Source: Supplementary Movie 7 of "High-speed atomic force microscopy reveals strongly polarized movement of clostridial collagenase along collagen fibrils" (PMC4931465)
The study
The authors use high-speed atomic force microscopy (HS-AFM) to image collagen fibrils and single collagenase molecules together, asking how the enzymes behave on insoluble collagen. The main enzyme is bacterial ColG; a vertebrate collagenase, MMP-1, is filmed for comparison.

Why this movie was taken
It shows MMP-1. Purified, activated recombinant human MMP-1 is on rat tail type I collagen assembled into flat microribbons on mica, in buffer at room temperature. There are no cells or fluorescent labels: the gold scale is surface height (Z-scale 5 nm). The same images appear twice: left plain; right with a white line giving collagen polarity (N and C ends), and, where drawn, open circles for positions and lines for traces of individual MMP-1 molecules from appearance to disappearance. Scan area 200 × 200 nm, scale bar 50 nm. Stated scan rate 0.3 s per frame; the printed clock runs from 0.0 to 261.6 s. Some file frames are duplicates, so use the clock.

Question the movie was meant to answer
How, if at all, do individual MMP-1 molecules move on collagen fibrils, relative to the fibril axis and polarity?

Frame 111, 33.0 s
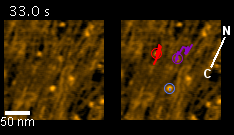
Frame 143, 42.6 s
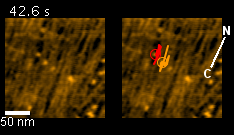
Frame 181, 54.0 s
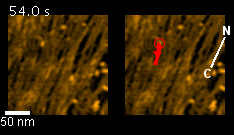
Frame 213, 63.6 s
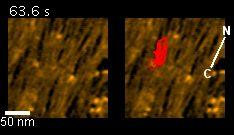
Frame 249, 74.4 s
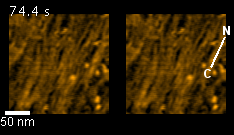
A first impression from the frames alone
MMP-1 turning points fall on two transverse bands about 66-71 nm apart, close to the collagen D-period. Seen: I projected trace ends and rests from the drift-corrected sheets onto the N-to-C line (reading error about 3-5 nm). Several fall level with the middle bump although they lie on different ridges: the C-side turns of the long-lived molecule (52.2, 60.0, 63.6 s), the rest of its neighbour (37.2-42.6 s), the C-side turn of the round-trip molecule (243-247 s), and the N-side ends of two visitors near the pit (149.4, 171.6 s). A second group lies about 66-71 nm toward N: the long hold (145.8-168 s), the C-side ends of both later lanes, the C-side end of the broad retraced band (89.4 s) and the start of the 96.0 s trace. Known: fibrillar type I collagen repeats every 67 nm. Inference: gap/overlap structure, or a repeated binding or cleavage site in register across neighbouring helices, may set where the enzyme stops and turns, so pauses would not be random defects. The notes treated each limit as local. Caveats: the pattern was found after the fact, other rests lie about 20-27 nm N of these bands, and the D-band is not clearly visible here.

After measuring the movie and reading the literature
MMP-1 turns on tilted lines near 65 nm
On one collagen ribbon, wandering MMP-1 molecules in seven separate lanes tend to turn back at levels about 64-67 nm apart, on lines tilted to the fibrils, but their resting places do not follow this repeat and why they turn is untested.

MMP-1 is a collagenase that wanders both ways along collagen. The first reader proposed that it rests and turns on two transverse lines about 67 nm apart, the natural repeat of the fibril.

As stated, the claim fails. I recovered the authors' circles and projected them on the N-to-C line. The named events are there, but only 6 of 35 rests fall on the two lines, and nothing folds significantly at 67 nm: rests p=0.55, positions 0.64, C turns 0.19, C ends 0.07. Rests stay unrelated under every projection tried.

Turning points behave differently once the lines may tilt. The paper notes that microfibrils lie at about 15 deg to the bands. At fibril angle plus 15 deg, 15 of 18 N-side limits share one phase within 12 nm, and all 7 lanes agree within 19 nm; minus 15 deg gives nothing. Molecules in one lane are not independent, so I also shifted whole lanes: over four families of points and all angles at 67 nm, p=0.015 (0.002 by track). With period also free, N ends keep 0.040 and N turns 0.045, C turns lose significance (0.22), C ends never had it. In three of four split-half tests the angle and phase learned on one half predicted the other. Edge, drift and scan lines do not explain it: in scan-line coordinates the effect vanishes.

The D-band, thought invisible, appears in averages at 66-70 nm with constant phase. N limits sit on the C-side flank of overlaps and C turns on the N-side flank, so molecules may be turning at overlaps. Three results speak against this. The image bands prefer 65-71 deg, not 80-83; at 72 deg the lane-level support is marginal (0.04). Half the tracks (9 of 18) cross an overlap centre, and molecules do not avoid overlap centres in time.

A second result is firmer and more ordinary: 17 of 22 tracks run lower than their lateral neighbours, 13 of 19 already before arrival. The paper already places MMP-1 at edges.

The paper calls the migration random and zeroes each trajectory at its own start, hiding shared levels. No paper I found folds MMP-1 turns on the D-band.

Seen: turning points, mostly N-side, in partial register along tilted lines, on one ribbon. Untested: cause. Bumps may be harder to follow on bright overlaps, which would create false limits there. Independent detection, inactive MMP-1 and more ribbons are needed. I put a true D-band effect at about 40-45%.

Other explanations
1. Detection bias: bumps are harder to follow on bright overlaps, so tracks seem to end or turn at their flanks. For: limits lie on flanks and tracks in low places. Against: many limits are reversals inside continuous tracks. Not tested; about 25%.
2. Local defects plus post hoc choice of angle. For: 7 lanes only, image angle disagrees, C ends and rests unrelated. Against: lane-level p=0.015 over four families and angles, split halves. About 25%.
3. Scan-line, edge or drift artefact. The lines are near horizontal, like the raster. Against: folding N ends in scan-line coordinates gives R about 0.19, in specimen coordinates 0.64-0.68; N ends >14 px from the top edge keep R=0.83; bump steady within about 1 px. About 3%.
4. Cleavage site as the stop. From recalled sequence (Gly775, about 0.31 D from the overlap's N edge) it should lie inside the overlap, not at its flanks; rests, where catalysis would show, are unrelated. About 2%.
5. A 23 nm repeat of C turns: global p=0.004 counting every turn, 0.13 with equal track weight. Not supported.

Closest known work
PMC4931465 (source, opened): nearest. Same movie; bidirectional random stepping along edges, and the ~15 deg tilt. Left as new: the shared levels of turning points across lanes.
PMC10006499 (opened by keyword): AFM of single fibrils before and after MMP-1, with D-band length; no enzyme positions in the passage returned.
PMC7413481 (abstract only): opticin binds one gap-region site per D-period; register, but static and another protein.
PMC7312686 (abstract only): antibody positions on D-periodic fibrils by AFM; no enzyme motion.
The earlier fluorescent MMP-1 tracking (pause classes I and II) is known here only through the source's supplement; not found or opened. Searches 25, 26, 29, 30, 33-36 found no fold of MMP-1 turns on the D-period, but they cover open abstracts only.

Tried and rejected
My first version called the periodicity not real; the tilt and lane tests contradicted that, so it was withdrawn. Rejected: untilted 67 nm rule; periodic rests; C ends by any test at 67 nm (C ends prefer 55 nm, p=0.03 by track, 0.37 by lane); 23 nm repeat; tilt the other way (50.7 deg, nothing); scan-line origin; time spent near overlap centres. An early tracker failed in dense traces and was replaced; one call returned nothing (19). Sampling is 0.6 s, so brief turns may be missed and single-sample outliers remain possible. Positions come from the authors' circles, not independent detection.

